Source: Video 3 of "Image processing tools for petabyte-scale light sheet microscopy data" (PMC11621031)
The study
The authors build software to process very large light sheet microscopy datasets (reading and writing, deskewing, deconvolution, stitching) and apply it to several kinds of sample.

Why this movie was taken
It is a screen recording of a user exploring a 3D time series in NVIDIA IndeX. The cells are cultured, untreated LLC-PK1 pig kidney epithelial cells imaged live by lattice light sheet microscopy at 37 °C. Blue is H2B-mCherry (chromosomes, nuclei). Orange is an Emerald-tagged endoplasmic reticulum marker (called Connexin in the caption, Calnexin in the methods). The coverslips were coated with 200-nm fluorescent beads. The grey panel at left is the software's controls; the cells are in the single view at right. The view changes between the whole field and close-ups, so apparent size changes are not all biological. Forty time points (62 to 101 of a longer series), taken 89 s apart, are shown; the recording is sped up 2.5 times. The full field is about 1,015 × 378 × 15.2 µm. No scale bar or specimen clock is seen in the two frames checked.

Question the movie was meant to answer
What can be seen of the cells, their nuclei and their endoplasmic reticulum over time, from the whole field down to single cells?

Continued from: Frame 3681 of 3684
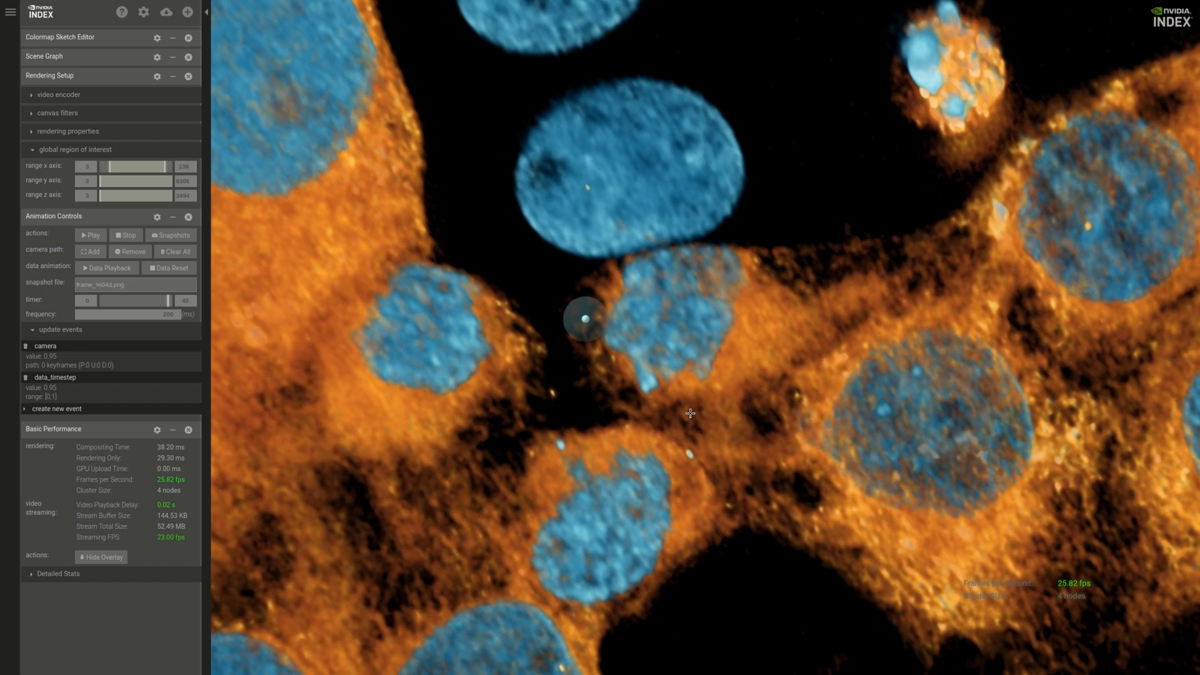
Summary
LLC-PK1 cells form a thin, mostly single-layered epithelial sheet, renewed by scattered divisions while most cells stay in interphase. The recording loops one series of about 58 minutes, so I order events by its timer. Dividing cells condense chromatin, gather spread, meshy ER into a dense rounded body, separate chromosomes, cleave and rebuild nuclei edged by ER. CDK1, cohesin cleavage and actomyosin probably drive these steps, but none is labelled. Cells without visible ER marker divide too.

Three neighbouring cells pass through mitosis out of step. All three reach anaphase within the series, at timer values near 0.58, 0.65 and 0.93, each about 14–18 minutes after leaving the threaded stage. A fourth cell has a grainy nucleus at about 3 minutes, thick threads by 16, a Y-shaped plate at 33, three separated chromosome sets by 42 and three cleaved bodies by 49. At 56 minutes it has three small, lumpy nuclei around an ER-poor gap, with frayed, respreading ER. Its path from threads to anaphase takes roughly 20 minutes, so no long arrest is evident. The patchwork of ER-marker expression shows no obvious change.

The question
The movie answers it partly. Frame 1 shows the whole sheet, its gaps and the marker-poor territories. Frame 1121 shows single interphase cells, with H2B-poor holes that are probably nucleoli and ER as a granular, streaky network around nuclei. Frames 435–715 and 1149–1793 show normal mitoses, including anaphase and cleavage. Frames 1835–1891 and 1926–1982 run through the three-way division, and frames 2385–3681 step through it slowly. Nuclear change and ER gathering and respreading are clear. Migration is not, because the viewpoint keeps moving and the series repeats. ER tubule dynamics are probably too fast for 89-s steps, and spindle poles, cell membranes and death are unlabelled. The marker's cytoplasm-filling pattern fits calnexin, not connexin.

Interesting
An untreated cell divides three ways. The Y-shaped plate, three anaphase sets and three cleaved bodies make tripolar segregation close to certain; extra centrosomes or a split pole are guesses. Supplementary Video 2 of the same paper appears to show the same cell, with the same neighbours, in section: one nucleus beforehand, a triangle of chromosomes around an ER-poor spindle region, then three rounded bodies. Its later hours keep three nuclei, but two come to lie pressed together with no clear border, so partial re-fusion or incomplete abscission is possible. In other multipolar cells such divisions usually give unequal chromosome sets and can bypass the spindle checkpoint [PMC2289843]. Centrin, pericentrin and tubulin markers would show the poles, a membrane marker would test separation, and chromosome counts would show the daughters' content.

ER-marker expression falls in patches with sharp borders. I am confident of the pattern, but only moderately that it reflects lost or silenced transgenes in related cells, since positive cells also lie inside marker-poor areas. Sorting both populations, testing for the transgene and treating with HDAC or DNA-methylation inhibitors would separate loss from silencing; lineage barcodes would test clonality.

One cell carries small rounded bodies beside its nucleus (frame 1121). Micronuclei are possible, but my confidence is low: the bodies are bright in both channels and smaller ones like them lie elsewhere in the cytoplasm, so lysosomes or engulfed debris fit at least as well. Lamin B1, centromere and lysosome staining, with tracking from the preceding mitosis, would distinguish these.

